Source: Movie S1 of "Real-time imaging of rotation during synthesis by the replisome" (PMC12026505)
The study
The authors rebuild T7 replication from purified proteins (gp5-trx polymerase, gp4 helicase-primase, gp2.5 ssDNA-binding protein) on 27-kb forked DNA tethered at both ends to a coverslip, and test how a topological barrier ahead of the fork affects the replisome. No cells are present.

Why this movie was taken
It is an example from the transverse-flow assay. Buffer flows perpendicular to the tethered DNA throughout imaging (downward in the frame), so the DNA appears as an arch. In unconstrained DNA a single biotin at each end leaves the parental strand free to rotate. DNA is stained with SYTOX Orange and imaged by TIRF; intensity is colour-coded (Batlow LUT, dark blue low, pink high). Single panel; printed clock in mm:ss, 00:00 to 02:48, 15 frames (about 12 s apart if evenly spaced). No scale bar. Other stained objects in the field are not identified.

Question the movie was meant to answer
Can the parental, leading and lagging strands be told apart during replication, and how do their position, length and shape change over time?

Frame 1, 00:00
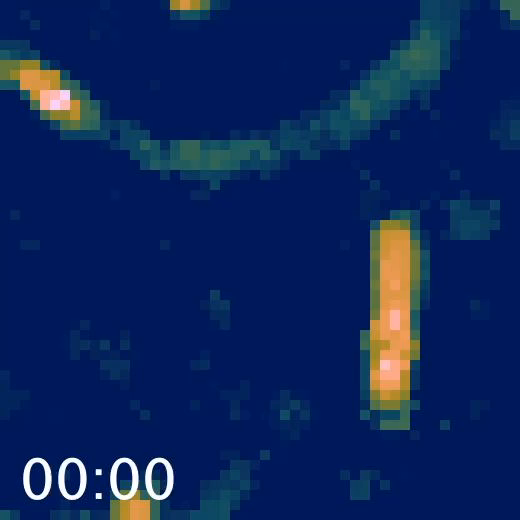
The system is a T7 replication fork rebuilt from purified proteins on one 27-kb DNA held at both ends. Gp4 helicase encircles the lagging-strand template and unwinds the parental duplex while priming. Gp5-trx copies the leading strand continuously and the lagging strand as Okazaki fragments, and gp2.5 coats exposed single strands. SYTOX Orange reports mainly duplex, so single-stranded gaps should look dim and places with more duplex bright. Each ~10.5 bp copied forces one turn between replisome and DNA (PMC12658067). This is probably the constrained substrate (Supplement 2), whose parental end cannot swivel. Torsion must then build up ahead of the fork, or the fork itself must rotate and wind the two daughters around each other (PMC13646288). By the authors' description, the lagging-strand product is the daughter free to wrap around the arch or hang in the flow, so the tethered daughter should be the leading one.

At this moment the DNA is a continuous, bowed tether: flow pushes its slack downstream while the ends stay anchored. Most of the arch is dim and fairly even, as expected for a single stretched duplex, probably still parental. One arm carries a short segment several times brighter, so extra duplex is concentrated there. This is probably the fork with newly made daughter DNA, although local compaction or an overlapping molecule would look similar, and one frame cannot show synthesis. No separate daughter strands are resolved. The bright rod lying along the flow is unidentified; it may be a DNA tethered at only one end.

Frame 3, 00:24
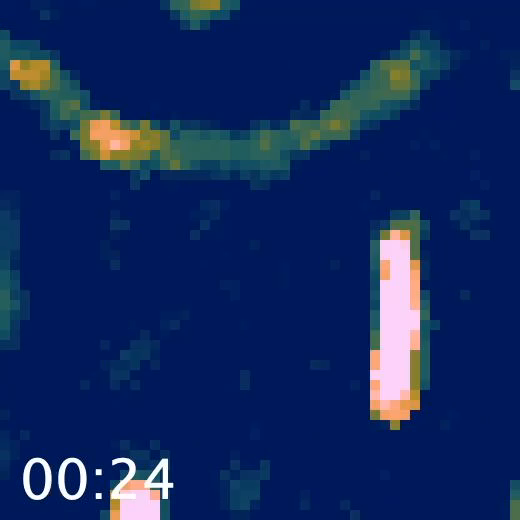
The replication fork is probably advancing into the parental duplex. The bright segment, taken as the fork, has travelled in one direction from its anchor toward the bottom of the arch in two successive steps. It leaves a dimmer stretch and a second, weaker bright patch nearer the anchor, as expected if daughter DNA builds up at a moving fork while already copied DNA is paid out behind it. The travel is roughly an eighth of the visible arch in 24 s, about 150 bp/s. That is only a rough figure, without a scale bar, but fits the ~150 nt/s reported for coupled T7 helicase and polymerase (PMC8472574). It supports the earlier reading, although a compacted coil that flow pushes toward the lowest point would move the same way. Continued travel past the bottom would favour replication.

Daughter arms are still not resolved. The lone rod also brightened strongly, so dye binding or illumination probably rose everywhere, and brighter DNA alone is not evidence of synthesis.

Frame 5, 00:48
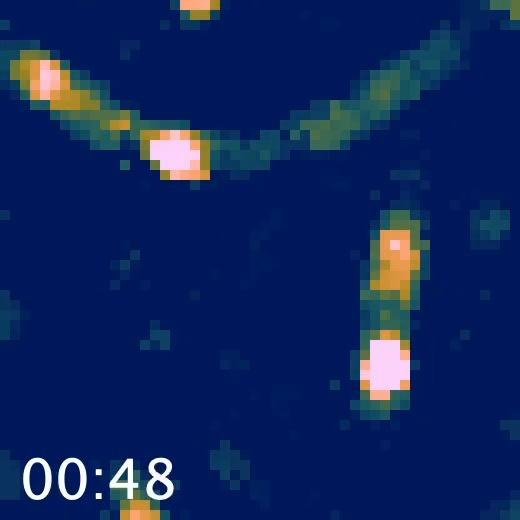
The fork probably keeps unwinding parental DNA and gathering new duplex. The bright spot has taken two more steps the same way, covering about an eighth of the visible arch in 24 s. That is again roughly 150 bp/s, so progress is steady. The spot also becomes compact and much brighter while the parental arm ahead and most of the lone rod dim. A field-wide rise in dye or illumination therefore cannot explain it, and more duplex per length is likelier. My guess is the lagging daughter with its Okazaki fragments, held against the tether at the fork. Wrapping by a rotating fork would do this, and it would explain why no arm trails downstream although the same flow keeps the rod extended.

Behind the fork, the tethered arm now outshines the parental side, as slacker or overlaid copied DNA would, but this is clear only in the latest frame. The parental duplex shows no convincing shortening, as its thinning ahead of the spot partly recovered.

The spot now sits close to the lowest part of the arch, so flow-driven sliding of a coil remains possible. Movement up the far arm would argue against it.

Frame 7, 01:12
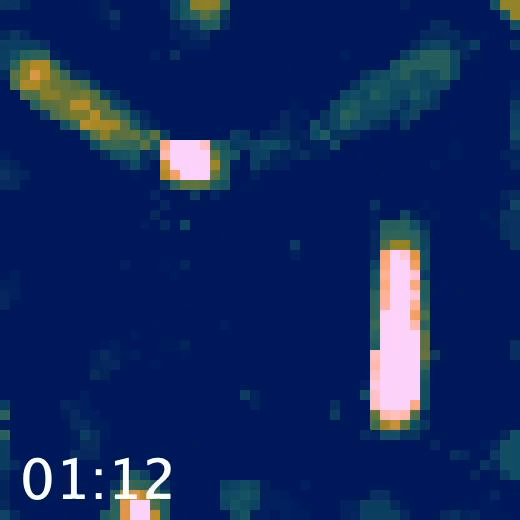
The presumed fork made little net progress, so unwinding either slowed or was masked by the tether's movement in the flow. The bright spot lurched toward the far anchor, then slipped back most of the way, ending only slightly ahead of where it began. T7 gp4 is not expected to run backward that far, so the excursion is probably tether motion. It is comparable to the earlier steps, which makes my 150 bp/s estimates less secure.

The tether is now nearly V-shaped, with the spot at its lowest point. This suggests a compact DNA mass catching flow, but a coil pushed there would also settle, so sliding stays possible. No arm trails from it although the lone rod stays fully extended, so the extra duplex is still held close to the tether, probably by wrapping.

The arm behind the spot stays brighter than the one ahead, consistent with extra duplex on the copied side. The parental duplex just ahead is very faint, perhaps stretched, moving, or lifted out of the TIRF field, and shows no convincing shortening. The lone rod brightens strongly without the parental arm following, so intensity alone cannot measure synthesis. Leading and lagging arms remain unresolved.

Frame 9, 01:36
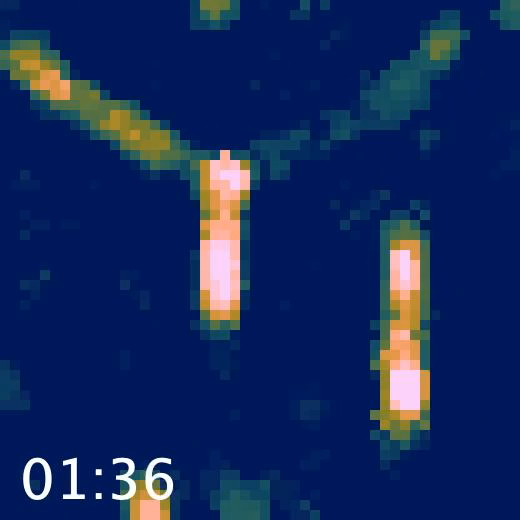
The free daughter, the lagging-strand product by the authors' description of this assay, has come away from the tether and stretched out in the flow, making the fork visible as a three-way junction. The compact spot opens into a bright arm pointing downstream, then lengthens and brightens modestly. The first extension is too abrupt for new synthesis: it would take several kilobases in 12 s, so DNA already in the compact mass probably unwrapped or unfurled. With a free end and low tension, the arm packs more duplex per length, which would explain its brightness.

The junction advances toward the far anchor in two similar steps, around 100 bp/s by the same rough scaling. The faint parental arm shortens modestly as the tethered daughter lengthens, as fork movement predicts. This weakens the sliding-coil explanation, though a loop or captured DNA is not excluded.

If the constrained parental end forces the fork to rotate, this extension is probably one of the transient releases between bursts of rotation that the authors describe. The arm that stays on the glass behind the fork is then the leading daughter. The movie itself shows only which daughter is free, not its sequence.

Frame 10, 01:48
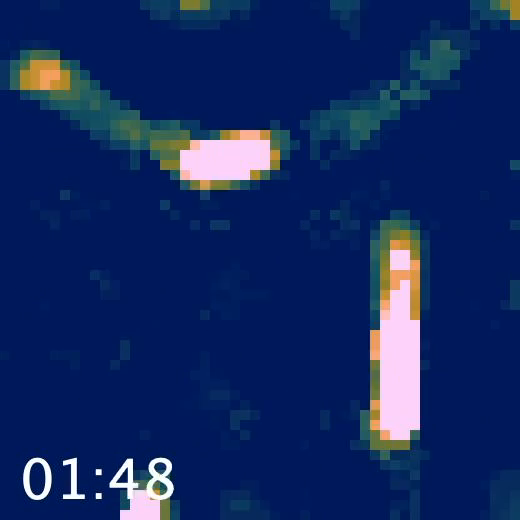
The lagging-strand product has been drawn up from the flow and gathered along the tether, probably wrapped around it by rotation of the fork. The free arm is replaced by a short, dense stretch about half as long, lying along the arch. Flow has not dropped, because the lone rod is as long as at any earlier time. Wrapping is what the authors describe when the parental end cannot swivel: the turns go into the daughters behind the fork instead. The frames do not resolve the turns, so a snag or recoiled coil is not excluded. Loss by breakage is unlikely with so much DNA still at the junction. The arch is shallower, as expected if the wrapped arm catches less flow.

The dense stretch reaches further toward the far anchor, consistent with fork advance, but it also spreads back over the tethered leading daughter and hides the junction, so I cannot measure a rate or true parental shortening. The tethered daughter dims to nearly parental level while the rod brightens, so its earlier excess brightness was not a reliable sign of copied DNA. A loop or captured molecule remains possible.

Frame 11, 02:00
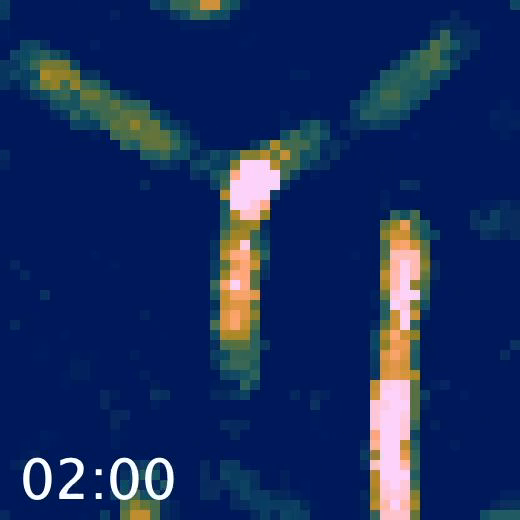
The lagging arm has stretched out in the flow again, so its wrapping at 01:48 was reversible and its DNA was not lost. It now hangs from the fork over nearly half of the tether's span. That much length within 12 s must be mostly existing duplex released from the tether, not new synthesis. A free end lets the arm unwind from the leading daughter when fork rotation pauses, so this is probably another transient release.

The lone rod also lengthens, now past the edge of the field, and the arch deepens over the same interval. The deeper arch fits extra drag from the released arm. Stronger flow may have helped, but a drop in flow does not explain the folding at 01:48, when the rod was already fully extended.

All three arms can be told apart again. The fork's leading edge has barely moved toward the far anchor, so this interval gives no reliable rate or parental shortening. A dense spot remains at the base of the arm, so some lagging DNA is probably still wrapped or folded there. The tethered daughter is again somewhat brighter than the parental arm, but both have dim gaps, so neither gap identifies single-stranded DNA.

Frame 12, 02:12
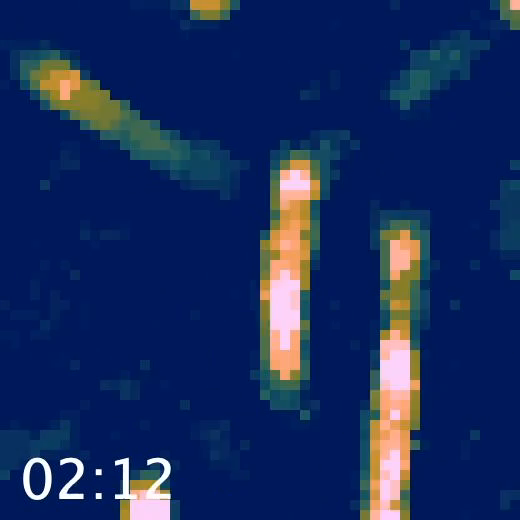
The replication fork has probably advanced again. The three-way junction moves toward the far anchor by nearly a tenth of the tether's length, so the parental arm shortens and the tethered leading daughter lengthens by a similar amount, each by roughly 15%. This matched exchange is what unwinding predicts, and it is the clearest parental shortening so far. The step corresponds to nearly 200 bp/s, but averaged with the almost stationary interval before it, the rate is about 100 bp/s.

The free lagging arm travels with the fork along its whole length while the lone rod keeps its place, so the arm is attached at the junction and not stuck to the glass. It lengthens by about a tenth, and its dense base shrinks as the outer half brightens. Release of wrapped or folded duplex probably contributes, so new synthesis cannot be separated out. Dim gaps flank the fork on both sides, so they do not identify single-stranded DNA. A loop sliding along the tether remains possible.

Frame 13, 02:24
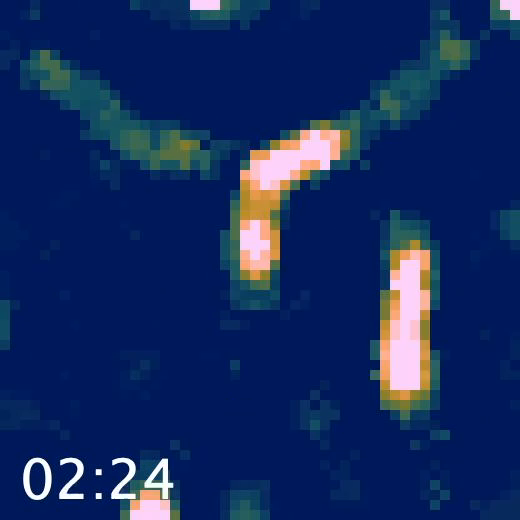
The lagging-strand product is probably being wrapped around the tether again as the fork rotates. The free arm is bent: roughly half lies along the arch as a dense stretch, and the rest hangs downstream from the rear end of that stretch, behind the presumed fork. This is the arrangement expected if the base of the lagging arm winds around the leading daughter just behind the fork while its free end still trails in the flow. The total length is nearly the same as before, so the duplex has mostly changed shape, with no clear gain or loss.

The lone rod shortens by more than a third and becomes denser while its upstream end roughly keeps its place, so flow or the rod itself may also have changed. It only returns close to the length it had through most of the movie, when a free arm stood fully extended, so weak flow alone is a poor explanation for the folding.

The dense DNA reaches further toward the far anchor by about a tenth of the tether. If that end is the fork, it has advanced at the earlier rate, but the folded arm hides the junction, so parental shortening cannot be confirmed. The tethered daughter dims to about parental brightness again, so intensity still does not distinguish these two arms.

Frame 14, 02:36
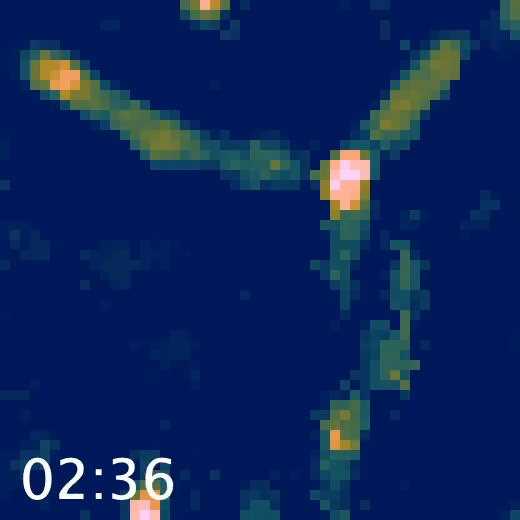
The fork is probably where the dense DNA ended at 02:24: the reopened three-way junction sits close to that point, with little further advance. This supports the roughly 100 bp/s advance I inferred then, and the reading that the lagging arm was lying back over the tether behind the fork. The parental arm is now clearly the shorter tethered arm, and the other, the leading daughter, spans most of the tether. That uneven division is what continued unwinding predicts, though a sliding loop is not fully excluded.

The lagging arm is now a compact knot at the junction with a faint tail hanging downstream. Part of it may be wound close to the fork. The lone rod also fades, lengthens and bends, while both tethered arms brighten. Free-ended DNA has therefore probably been swept about during exposure or lifted from the TIRF field, and a general loss of dye or light is unlikely. The faint tail is not evidence of lost duplex or of single-stranded DNA, and its visible length cannot measure synthesis.

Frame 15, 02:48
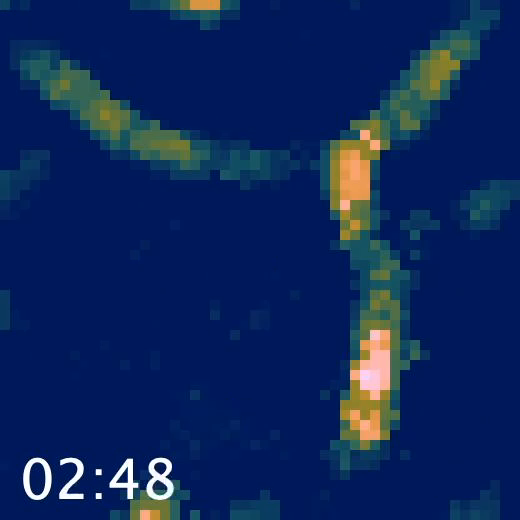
The lagging arm is unfolding again from its knot, so the dim tail at 02:36 did not mean lost DNA. Its dense duplex spreads about half as far again downstream. The lone rod also shortens, straightens and brightens while both tethered arms dim. This opposite swing fits changes in flow and in height within the TIRF field, not synthesis. The arm's tip now meets or overlaps the rod, so its true length cannot be read.

Dense DNA reaches slightly further up the parental side, but this is too small to count as fork advance. The tethered leading daughter stays dimmest beside the fork. A lasting single-stranded gap is not expected on a continuously copied strand, so tension or lift is the likelier cause.

Over the movie, the parental arm has shrunk to a little under a third of the tether, as expected if its duplex is unwound into two daughters. That is about 16 kb, or some 1,500 helical turns. The lagging arm's repeated folding onto the tether fits those turns going into fork rotation, but the rotation itself is not resolved.

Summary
This is a rebuilt T7 replisome on one doubly tethered DNA: gp4 unwinds the parental duplex, gp5-trx copies both strands and gp2.5 coats exposed single strands. SYTOX Orange reports mostly duplex. The movie is probably S2, the constrained substrate, whose parental end cannot swivel. At 00:00 a dense segment, probably the fork with new duplex, lay near one anchor. By 00:48 it had moved along the arch and compacted, and at 01:12 it sat at the point of a V with little net progress. By 01:36 it had opened into a three-way junction, with the lagging-strand product trailing downstream. That arm folded onto the tether at 01:48, stretched at 02:00, lay partly along the tether at 02:24 and knotted at 02:36. At 01:48 the lone rod was fully extended, so weak flow does not explain the folding. Wrapping by a rotating fork, as the authors describe, fits better. Meanwhile the junction kept advancing, passing the lowest part of the arch, which argues against a coil simply pushed there by flow. It crossed about 60% of the tether in 168 s, roughly 95 bp/s if DNA is evenly stretched. By 02:48 the parental arm was a little under a third of the tether.

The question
Partly. Three arms can be told apart from 01:24, best at 01:36, 02:00 and 02:12, but not when the lagging arm lies on the tether (before 01:24, at 01:48, and partly at 02:24). The parental arm, ahead of the junction, shortens from most of the tether to under a third, most clearly between 02:00 and 02:12. The tethered leading daughter lengthens in exchange. The free lagging daughter travels with the fork and alternates between folding onto the tether and extending downstream. Its length therefore cannot measure synthesis, and at 02:48 it overlaps the rod. Strand names come from the authors' description of the assay, not from anything labelled here. A sliding loop is unlikely but not excluded.

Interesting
1. At 02:24 the lagging arm lies along the tether while its end hangs from the rear of that stretch, behind the presumed fork. This fits winding around the leading daughter, which is where turns should go if the parental DNA cannot swivel. In the companion unconstrained movie the arm stays extended in every frame from its appearance at 01:36 to 03:24. Confidence is moderate, with one molecule of each kind and no turns resolved. A topoisomerase that unlinks duplexes should free the arm.

2. The extra duplex stayed compact until after 01:12, although the same flow kept the rod extended, and then unfurled abruptly. Early wrapping would explain this, but the product may also have been too short to stretch, or held by proteins. Confidence in the abrupt opening is moderate; in its cause, low. Varying gp2.5, salt and flow speed would separate these.

3. The parental arm shows no persistent bright spot like a plectoneme and is brighter, not dimmer, at 02:48 than at 01:12. Fork rotation that relieves positive supercoils ahead would fit. The advance also slows from about 150 bp/s in the first 48 s to about 75 bp/s afterwards, which might reflect growing torsion or tangling behind the fork. Confidence is low, because tension, tether motion and dye binding also matter. Many molecules, with and without gyrase, would test it.

